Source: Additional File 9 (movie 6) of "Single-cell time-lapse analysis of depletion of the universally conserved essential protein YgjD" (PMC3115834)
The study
The authors put essential Escherichia coli genes under an arabinose-inducible promoter (Para), which is repressed by glucose, and follow single cells growing into microcolonies as the protein is depleted. The main subject is YgjD; other essential genes are depleted for comparison.

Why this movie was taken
It is one of three comparison depletions (fldA, ffh, dnaT). The strain is a Para-dnaT conditional lethal mutant in the MG1655 background. dnaT and the following gene, dnaC, belong to the primosome, needed to initiate DNA replication. Cells were shifted from 0.01% arabinose to an LB agar pad with 0.4% glucose at 37 °C, which turns off dnaT expression; protein already present is then diluted and degraded. Single panel, greyscale transmitted light (looks like phase contrast; the paper does not say), no fluorescent marker; cells appear dark on a grey background. One frame per 4 min, 100 frames, so about 6.6 h; no printed clock. Scale bar 5 µm.

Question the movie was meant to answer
How do the growth, division and shape of the cells change, if at all, while DnaT is depleted, and when?

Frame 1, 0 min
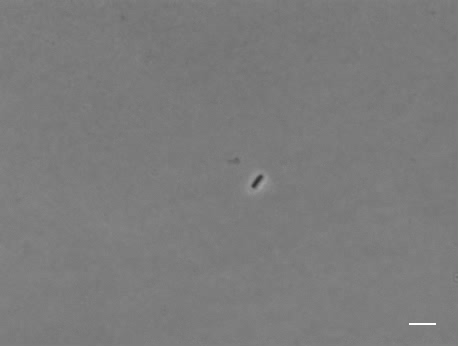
The system is a single E. coli founder cell whose supply of a replication-initiation protein has just been cut off. Normally DnaA opens the origin, and DnaC loads the DnaB helicase there. DnaT works with PriA and PriB to reload helicase at forks that have stalled or collapsed, so replication can finish. In rich medium at 37 °C, rounds of replication overlap, and division waits for finished, segregated chromosomes: nucleoid occlusion keeps FtsZ rings off unsegregated DNA, and SOS-induced SulA blocks FtsZ when DNA is damaged. Here glucose represses Para, so no new DnaT should be made; because dnaC lies just downstream, its expression may fall too. The existing protein must then be diluted by growth and degraded, so any defect should lag the shift by some generations. The movie asks whether cells then keep adding mass without dividing, as replication blocks often cause, or slow their growth as well.

At present the founder looks healthy: a straight, evenly dark rod about 3 µm long and 1 µm wide, with no visible constriction, bulge or filamentation. It probably still carries working DnaT made in arabinose. One frame cannot show its growth rate, and without a DNA or protein label neither replication nor DnaT level is visible.

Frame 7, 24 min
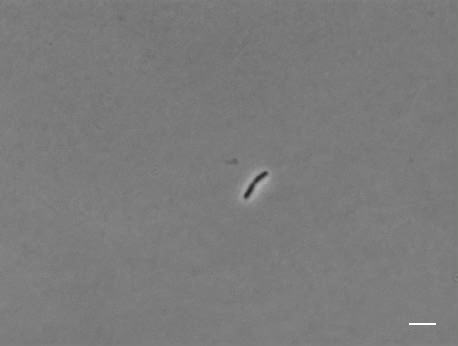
The founder is growing at full speed and is now dividing, so the shift to glucose has not yet visibly impaired its cell cycle. It elongates from about 3 to 6.5 µm in 24 min with little change in width, a doubling time of just over 20 min, which is typical of healthy E. coli in LB at 37 °C. Growth is continuous, with no obvious lag after the transfer.

A constriction appears near mid-cell around 20 min and is clear by 24 min. The two halves are similar in length and now meet at an angle, but whether the septum has closed cannot be resolved. The FtsZ-based division machinery therefore works, and the chromosomes at mid-cell were probably segregated enough to permit it. This division would mostly reflect replication rounds begun before the shift, so it says little about new initiation. Even without degradation, one mass doubling would only halve the DnaT inherited. The slight bend from 16 min probably reflects pushing against the pad, not a wall defect.

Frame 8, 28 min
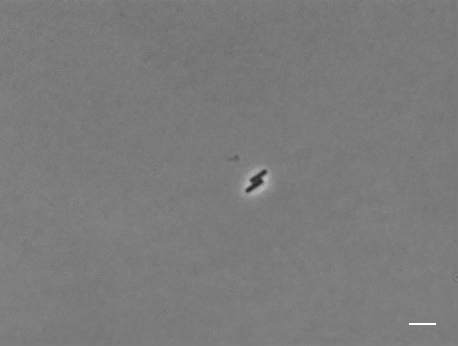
The founder has completed its first division after the shift. Its two halves, joined end to end at 24 min, are now separate daughters lying parallel, with their new poles slid past each other by about 2 µm. Such an offset requires the septum to have closed and the shared wall to have been cut, which in E. coli is done mainly by the periplasmic amidases AmiA, AmiB and AmiC.

The sliding exceeds what 4 min of elongation could add, so growth alone did not drive it. Probably the angled, compressed pair sprang free when the last wall link was cut, and the pad's surface film drew the cells together. Side-by-side sliding is common in healthy E. coli microcolonies.

Each daughter is about 3.6 µm long, so division was nearly symmetric and mass growth continues at roughly the earlier rate. Neither daughter shows a depletion defect; each has probably inherited about half the remaining DnaT.

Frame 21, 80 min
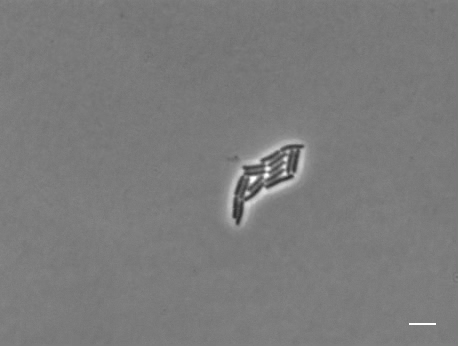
The depleted lineage is still running a normal fast cell cycle: its two daughters have become about 16 cells, three more rounds of division in 52 min. There are four cells at 44 min, about eight by 56-64 min and about 16 now, so the cells divide every 17-20 min. Most are 3-5 µm long and evenly wide, so division keeps pace with growth and nothing is filamenting.

If no new DnaT is made, four doublings have cut the founder's stock to about one-sixteenth per cell, or less with degradation. Enough apparently remains, perhaps because restart needs few molecules. In fast-growing E. coli, initiation precedes division by about an hour, so the latest divisions probably depend on rounds begun around 20 min, soon after the shift. Normal division now therefore cannot rule out failing replication.

Sisters still slide into side-by-side pairs, and elongation buckles their end-to-end contacts, giving a bent, gapped colony. That is ordinary microcolony mechanics, not a shape defect.

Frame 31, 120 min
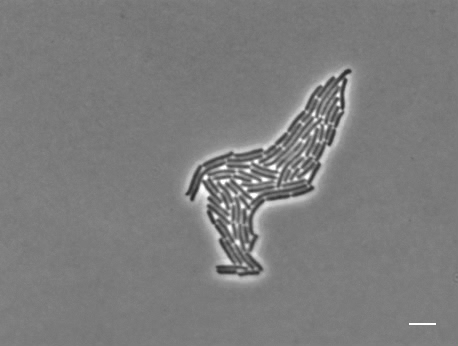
The lineage is still growing and dividing quickly, with only a hint that division may be falling behind. In 40 min the colony covers about five times its former area, so mass doubles about every 16-18 min, as before. About 16 cells become roughly 80, through a fairly synchronous wave of divisions near 84-92 min and another near 104-112 min, so cell number has so far nearly kept pace with mass.

Many cells are now 4-6 µm long, and one bowed cell at the inner bend may be about 7 µm, against 3-4 µm around 92 min. This could be early division delay, but the cells may simply be late in a shared cycle; the next wave will tell. Their width stays even.

If synthesis stopped, over six mass doublings have diluted DnaT to about one-hundredth. The latest divisions probably rest on rounds begun near 50 min, when several-fold more remained.

Elongating cells still push and buckle one another, which swings the tip cells sideways and bows cells at the bend.

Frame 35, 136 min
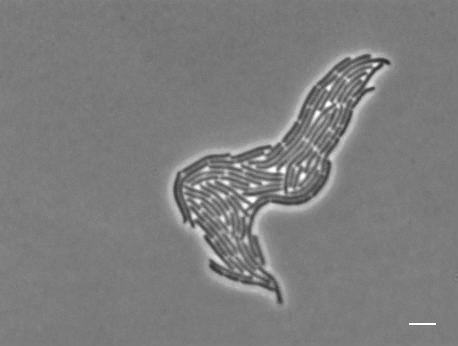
The lineage now seems to be slipping from balanced growth into growth without enough division, which supports the delay suspected at 120 min. Mass is still rising, with the colony covering about one and a half times its former area. Yet the expected wave of divisions is not obvious. Some cells may have divided, but many are now 6-9 µm long: the pair at the outer corner lengthens from about 6 to 9 µm without a clear constriction, and the cell at the inner bend stays undivided. Width remains even, so wall synthesis along the sides continues and it is septation that lags.

Elongation may be easing too: the corner pair's doubling time is now about 23 min and the colony's about 28 min.

Probably low DnaT, perhaps with low DnaC, is leaving chromosomes unfinished, so nucleoid occlusion or SOS-induced SulA blocks FtsZ; neither is visible here, although inactivating DnaC is known to induce SOS (PMC2500167). Failed fork restart could act sooner than failed initiation. Crowding or nutrient shortage is unlikely: in the study's wild-type movie on glucose, much larger colonies still double about every 20 min and stay short.

Longer cells now bend under pressure from neighbours, curving along the colony edge and closing the side notch.

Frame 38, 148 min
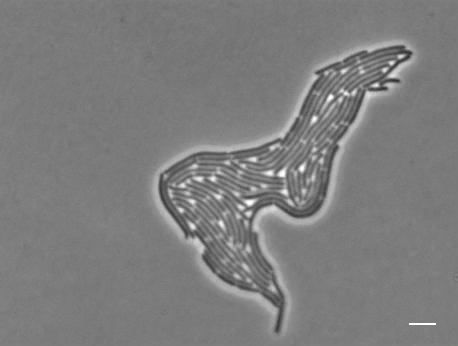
Growth and division are separating further, as the delay inferred at 136 min predicts, though the division block is not yet complete in every cell. The pair at the outer corner lengthens from about 9 to 13 µm with no clear constriction, and many neighbours have also become long while keeping an even width. The rod-building machinery therefore still works while septation lags, most likely because unfinished or unsegregated chromosomes restrain FtsZ. Near the tip of the longer arm, an end-to-end pair appears to snap side by side between 144 and 148 min, so some cells probably still complete division.

The corner pair now doubles in about 25 min, and the colony, growing about 1.3-fold in 12 min, in 30-35 min, against 16-20 earlier. Both support the easing of growth suspected at 136 min.

At the opposite end, splayed cells swing back against the colony by 140 min, too fast for growth alone; neighbour pressure and the pad's surface film probably drive it. Continued elongation pushes the curved cells at the inner bend outward into a deeper loop.

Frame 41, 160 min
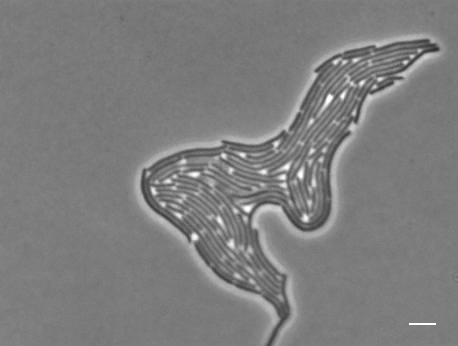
The cells are still growing with little division, so the block on septation is holding while rod elongation continues. The pair at the outer corner lengthens from about 13 to 17 µm with even width and no clear constriction, and many neighbours have also become long, smooth filaments. Short cells remain in the longer arm, so cells differ in how far the delay has gone, perhaps because they inherited different amounts of DnaT or met replication trouble at different times. No cell visibly lyses or bulges, so the envelope is holding.

The corner pair's growth gives a doubling time near 32 min and the colony's roughly 1.2-fold expansion a slower one, which supports the slowing seen at 148 min, though both are rough measures.

The elongating filaments deepen the inner loop, and an edge file on the longer arm parts end to end at 160 min. A small central patch of the colony loses its cell outlines from 156 min, more than softer focus alone would explain, possibly because compressed cells are starting to buckle out of the single layer.

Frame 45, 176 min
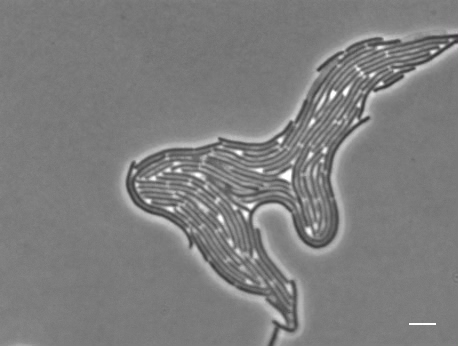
The lineage keeps elongating with sparse division, and one cell has probably lost its envelope. Along the upper edge of the longer arm's tip, a dark filament about 10 µm long turns into a pale outline between 164 and 168 min and stays that way. This suggests lysis, with dense cytoplasm lost and the empty wall left behind. It appears isolated, so its link to depletion is uncertain.

The corner pair lengthens from about 17 to 22 µm without a clear constriction, a doubling time near 44 min. The colony in view grows only about 1.15-fold, partly because its longer arm is leaving the field. Growth is therefore probably slowing further. One possibility is that unreplicated chromosomes leave fewer gene copies per unit of cell mass.

The filaments extend the loop and bend the corner pair's end outward, while the shorter arm's end-to-end tip cells kink sharply at 168 min. In the colony centre, a small patch stays unresolved and partly darker now that focus is sharper, which fits a few overlapping cells; the rest remains one layer.

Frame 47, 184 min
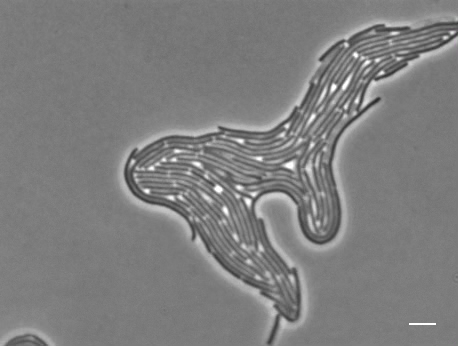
The lineage continues to grow with little visible division, and its rods still hold their width. The pair at the outer corner lengthens only slightly, from about 22 to 23-24 µm, with no clear constriction. That is too small a change for a reliable doubling time, but it fits the slower growth already suspected. Wall synthesis has not stopped, so septation remains the more strongly affected process.

The filament leaving the notch on the longer arm pushes its free end about 2-3 µm farther out, and the side loop lengthens by roughly 1 µm. An end-to-end contact inside the colony opens into a wider gap as its cells are displaced; this alone does not show a new division. At the shorter arm's tip, the sharply hooked cell folds back alongside its neighbours between 180 and 184 min, probably pulled in by the surface film.

The pale, probably lysed cell persists, and no further lysis is evident. Slide drift brings a neighbouring colony into view; its long, curved cells hint that this lineage is not alone in filamenting.

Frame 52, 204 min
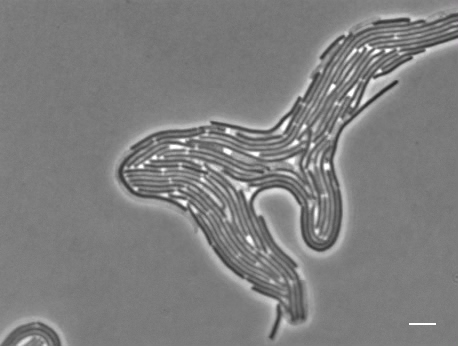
The system has moved from filamentation alone toward filamentation with recurring cell death, while the survivors keep growing. Dark filaments become pale outlines at the longer arm's upper edge and at the shorter arm's tip, both between 188 and 192 min. The outward-bent end of the corner pair pales by 200 min. Each loss takes one or two frames, which suggests abrupt envelope failure and escape of dense cytoplasm rather than gradual starvation. Pale patches near the junction by 204 min may be further ghosts, but overlap or displacement could also produce them.

The lysis seen at 176 min therefore no longer looks isolated. Prolonged division block and replication stress probably weaken the envelope, though the trigger is unseen and bending could contribute. Losing the outer corner filament also leaves a sharper corner and ends its use as a growth measure.

The notch filament's free end still advances nearly 4 µm and the loop lengthens about 1-1.5 µm, with even widths. Elongation thus continues, without a clear return of division.

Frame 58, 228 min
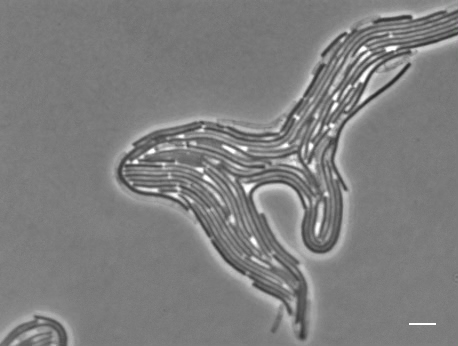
Cell death is now offsetting much of the lineage's remaining growth. A filament along the concave upper edge becomes an empty outline between 208 and 212 min, the short cell hanging from the shorter arm's tip pales by 216 min, and a cell beside the notch by 220 min. Each loses contrast within a frame or two and leaves a ghost, again suggesting sudden loss of cytoplasm through a failed envelope.

The loop lengthens less than before, and the colony outline barely expands. Some survivors still elongate: the notch filament's free end advances about 3.5 µm, and the shorter arm's tip pushes out about 3 µm as a dark, probably overlapping bundle. Slower biosynthesis probably contributes, but lysis also removes cells that were pushing, so the outline underestimates single-cell growth.

A free end peels from the loop's outer side by 220 min, from a late septation or an old end-to-end contact giving way. From it a dark strand runs unbroken past the notch to the notch filament's free end, so this is probably one undivided cell about 30 µm long. Grey interior patches may be ghosts or stacked cells. No clear wave of division returns.

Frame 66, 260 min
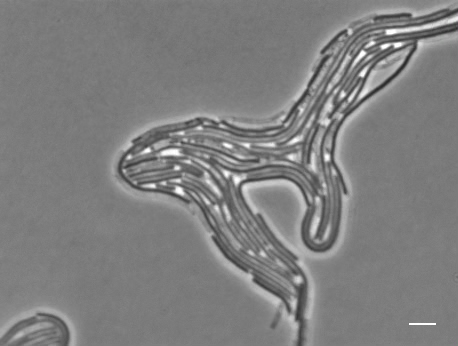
Death now outweighs growth in this lineage. Cells lyse throughout the colony interior, not just at its edges: dark filaments in the blunt end and both arms give way to pale, sometimes grainy tracks and widening gaps, most noticeably from 240-244 min. The grainy remains make ghosts the better reading of at least some of the grey patches left open at 228 min. As turgor is lost, the empty envelopes probably collapse and neighbours close in, so the base of the shorter arm narrows by roughly 2 µm.

The loop no longer lengthens. Between 248 and 252 min, part of its innermost hairpin goes, leaving one strand with a free end; lysis is likelier than a late division, since the opposite strand disappears.

Some survivors still elongate. The shorter arm's tip extends out of view, and the notch filament's end advances about 4 µm to touch the longer arm by about 240 min. Its other end, beside the loop, also moves outward, so the whole filament is growing rather than sliding, though it now needs well over two hours to double. Remaining rods keep their even width, so septation and survival fail before rod shape does.

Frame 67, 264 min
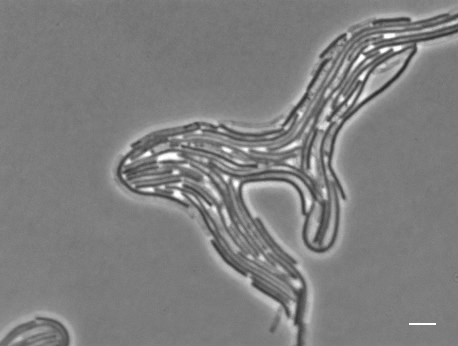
Cell death continues, now inside the side loop, where another long filament loses its dense cytoplasm within one 4-min interval. At 260 min the bend of the loop was a dark band about 2 µm thick, probably two filaments side by side. By 264 min only a thin outer strand remains around a pale interior, while the short strand within stays dark. Sliding could move a filament but would not easily empty so much of a curved path at once, so abrupt lysis is the best reading. It also supports lysis over late division for the loss seen there at 252 min.

The loop's tip hardly moves, so the surviving outer filament, perhaps with the empty envelope, still holds its shape. In the arch leading to the loop, the middle one of three packed strands goes in the same interval and a bright gap opens between its neighbours. That is probably lysis too, perhaps of the same long filament or of a second one. Elsewhere there is little net growth and no clear division.

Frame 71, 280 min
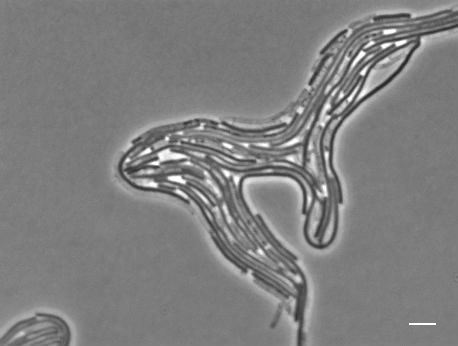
Death continues, while the survivors grow only slowly: more cells empty, and the colony outline no longer expands. Along the upper edge of the longer arm, the lower part of a dark file becomes a pale, grainy track between 264 and 268 min and stays so, which is best read as abrupt lysis. In the same 4 min, a filament in the blunt end disappears and the gaps around it widen, so survivors there lose side support. At the shorter arm's lower edge, a dark cell greys by 280 min, possibly another lysis just caught.

Growth has not ended in every cell. The notch filament, undivided, lengthens from about 34.5 to 36 µm between 268 and 280 min, moving outward at both ends, which sliding could not do. The free end of the filament arching toward the loop advances a little under 1 µm relative to its neighbours, though there sliding remains possible. The notch filament's other end, splayed from the loop's outer side, swings back by 268 min, too fast for growth and probably drawn in by the surface film. Remaining rods keep even widths, and no clear division appears.

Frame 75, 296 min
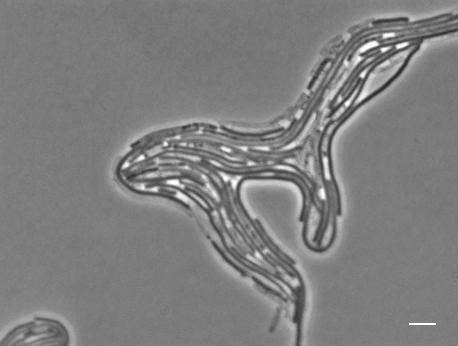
Cells keep dying one by one while a few survivors still elongate slowly. A dark cell on the upper edge of the longer arm turns into a grainy remnant between 280 and 284 min. A long filament at the junction, still dark at 288 min, is a pale, debris-filled track by 292 min. Losing so much dense cytoplasm in one interval again points to abrupt envelope failure. The shorter arm's lower edge also opens pale gaps by 284 min, which supports the lysis suspected there at 280 min. The staggered timing suggests that each filament fails on its own, probably from accumulated replication damage and a prolonged division block.

Surviving filaments close into the hole in the blunt end by 288 min, probably as lost support lets neighbours and the surface film push them together. Of the free ends beside the loop, the notch filament's advances roughly 1.5 µm and its whole length rises to nearly 38 µm, so growth continues there. The arch's end advances only about 0.5 µm, for which relaxation after the lyses would suffice. The loop's tip stays put, rod widths remain even, and no clear division appears.

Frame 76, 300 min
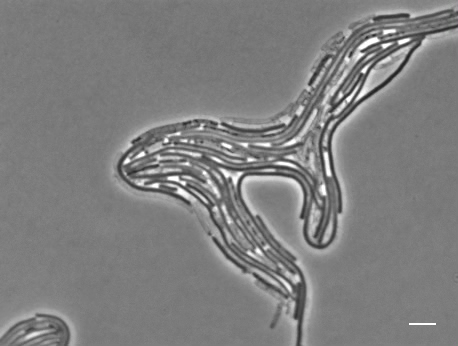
The survivors are close to a standstill this interval, with no clear new lysis, division or constriction. The whole field shifts together, neighbouring colony included, so most of the apparent movement is stage drift. Once that is allowed for, the free ends beside the loop advance by at most a few tenths of a micrometre, too little to separate slow elongation from mechanical settling.

A narrow gap opens between neighbouring filaments in the arch leading to the loop, and one widens beside the short cell at the blunt end's lower edge. Both filaments along the arch gap stay dark and intact, so this is probably small-scale slipping as support is lost, rather than another death.

The emptied cells stay pale and grainy, as expected if lysis is irreversible. A pause this short fits sporadic, cell-by-cell failure and does not show recovery. The remaining filaments keep even widths, so their envelopes are still holding.

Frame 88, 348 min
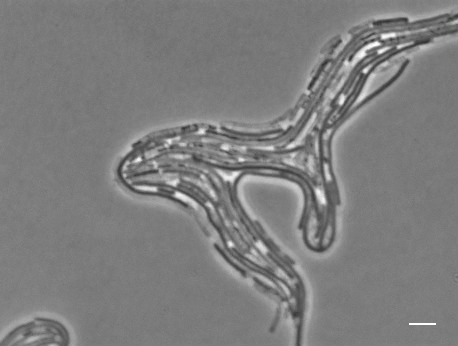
The colony is winding down: the surviving filaments lyse piecemeal, and little sign of growth remains by the end of the interval. The clearest death is the notch filament's. Undivided, it first creeps from about 38 to 39 µm by 312-316 min. Between 328 and 332 min both of its ends, one near the longer arm and one beside the loop, pull back about 2 µm each, so it shortens by about a tenth while paling along its whole length. Sliding cannot draw in both ends at once, so sudden loss of turgor is the best reading: the stretched wall recoils as the envelope fails. It then turns greyer and grainier.

At the lower side of the blunt end, long dark tracks give way to a bright gap between 336 and 340 min, best read as another lysis. Dark cells at the shorter arm's tip become greyer and more broken up by 348 min, and grainy remnants spread through the body. Some late greying is probably softer focus, so the deaths cannot be counted.

After allowing for drift, the arch's free end beside the loop advances only a little over 1 µm in 48 min, which may be settling rather than elongation. No clear division appears, so the pause at 300 min was not recovery.

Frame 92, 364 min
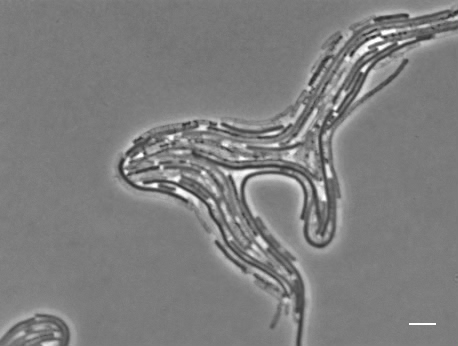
The colony remains near standstill: no division or resumed elongation is evident, and what moves is mostly filaments relaxing as their dead neighbours stop bracing them. Between 348 and 352 min, the filament lining the arch peels from the shorter arm. Its bend jumps about 1 µm inward and the bright wedge there widens, then creeps only a little farther. In the same interval, its free end beside the loop retreats nearly 1 µm relative to the loop's tip, with a little more by 364 min. One sudden shift at both places suggests mechanical slip or release of a strained filament, perhaps with some turgor loss, although it stays dark. The retreat also makes settling the likelier explanation for this end's slow advance before 348 min.

The notch filament, already shortened at both ends, goes on decaying. Its stretch toward the junction becomes thinner, paler and grainy while the free end stays darker and draws back a further half micrometre or so, even though focus is sharper by 364 min. That fits continued loss of cytoplasm from a lysed cell. Other surviving filaments keep their dark, even rods, so death remains staggered.

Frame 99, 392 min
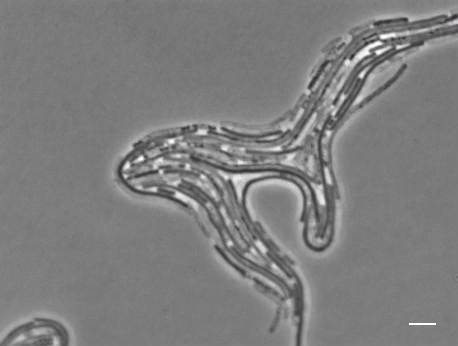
The colony has essentially stopped growing, while scattered survivors still die. Allowing for drift, the free end beside the loop and the loop's tip keep their relative positions to within a few tenths of a micrometre. This supports reading the end's earlier advance as settling, and no constriction or division is evident.

The clearest losses come late, between 388 and 392 min: a dark cell on the longer arm's upper edge becomes a pale, grainy remnant, and the long filament at the blunt end's lower side loses contrast along much of its path, probably a second lysis. Such abrupt losses after a long quiet stretch suggest that non-growing filaments remain vulnerable to envelope failure. The notch filament becomes grainier while its free end stays put.

Overall, about six generations of normal growth and division precede filamentation, slower growth, then staggered lysis. That order fits dilution of DnaT, and possibly DnaC, followed by blocked chromosome replication, though neither protein nor DNA is visible. Intact rods keep even widths even now.

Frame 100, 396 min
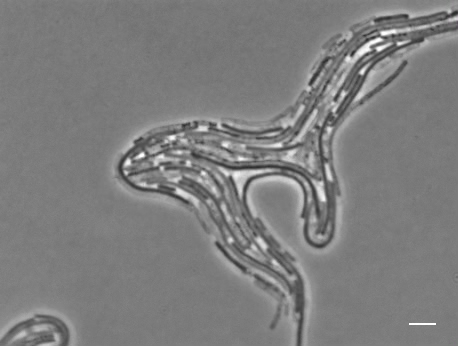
The colony stays at a standstill in this last interval. No survivor clearly elongates, constricts or divides, and nearly all the apparent movement is drift shared with the neighbouring colony. The arch's free end, the loop's tip and the notch filament's end keep their relative positions.

The cells that paled at 392 min, on the longer arm's upper edge and along the blunt end's lower side, remain pale, which supports lysis over a brief focus change. In the middle of the shorter arm, one strand looks grainier and more broken up, possibly another envelope failing, but the change is too small to be sure.

Several long filaments, including those lining the arch and loop, remain dark and evenly wide, so they probably still hold their cytoplasm. Holding cytoplasm does not show that they could recover: without visible growth or septation, they may be alive but arrested, and nothing here reports their DNA or remaining DnaT.

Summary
In *E. coli*, division waits for replicated, segregated chromosomes. DnaT helps reload helicase at failed forks and DnaC loads helicase, so losing them should stall replication and, through nucleoid occlusion or SulA, restrain FtsZ. After the shift, one founder grows and divides normally: first division by 28 min, about 16 cells at 80 min and roughly 80 at 120 min, with mass doubling every 16-20 min. The lag fits dilution of inherited protein. From about 120-136 min division falls behind elongation, and cells become long filaments of even width. Growth eases at nearly the same time: a tracked filament doubles in about 23 min at 120-136 min, 32 min by 160 min and 44 min by 176 min. A first probable lysis appears at 164-168 min, and deaths recur from 188 min. By about 260 min death outweighs growth. One filament still creeps from about 30 µm at 228 min to 39 µm at 312 min, then shortens and pales abruptly at 328-332 min. Thereafter the colony is near standstill, with filaments relaxing as neighbours fail and further losses as late as 388-392 min. Some dark filaments remain at 396 min, possibly arrested. DNA, FtsZ and DnaT are never visible, so the molecular chain is inferred.

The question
The movie answers the timing and shape questions fairly clearly, but the cause only partly. Growth and division are normal for about six generations (0-120 min). Division fails first and most severely: cells of 6-9 µm at 136 min lengthen to 17-22 µm at 160-176 min without clear constriction, although a few divisions probably still occur near 148 min. Growth slows from about 120-136 min, is very slow from 228 min and is hard to detect after about 316 min. Rods become long and bent but keep even widths, and many lyse (204, 260, 332, 392 min). Later colony growth rates are rough because filaments leave the field and lysis removes mass. The study's wild-type MG1655 movie on the same glucose medium keeps doubling every 19-20 min, with short cells, in colonies much larger than this one when it slowed. Glucose, crowding or nutrient limits are therefore unlikely causes of the early slowing and filamentation, though that movie lasts only 198 min and cannot speak for later deaths. One lineage, without an arabinose or complementation control here, cannot separate loss of DnaT from reduced DnaC, whose inactivation is known to induce SOS (PMC2500167).

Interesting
1. Lysis is abrupt and staggered over more than 3 h. The notch filament shows its mechanics: within 4 min both ends draw in, its length falls by about a tenth and it pales throughout, as expected when turgor no longer stretches the wall. Cells may fail individually through replication damage, envelope stress or induced prophage-like genes. The lysis is well supported; the cause is a guess. Test: combine a SulA or SOS reporter with a membrane-integrity dye, and repeat in *sulA* or *recA* mutants.

2. A dark rod of about 6-7 µm on the longer arm's upper edge looks almost unchanged from 204 to 396 min, while nearby filaments elongated or lysed. It may have arrested early and thereby escaped lysis. Confidence is moderate, as its identity between frames is likely but not certain. Test: track such cells with DNA and DnaT labels, then restore arabinose.

3. The loop's outer filament keeps its hairpin after inner neighbours lyse. Growth under bending may have set curvature into the wall, as reported for confined *E. coli*; surface adhesion could also hold it. Confidence is low to moderate. Test: release filaments into liquid and measure recoil.

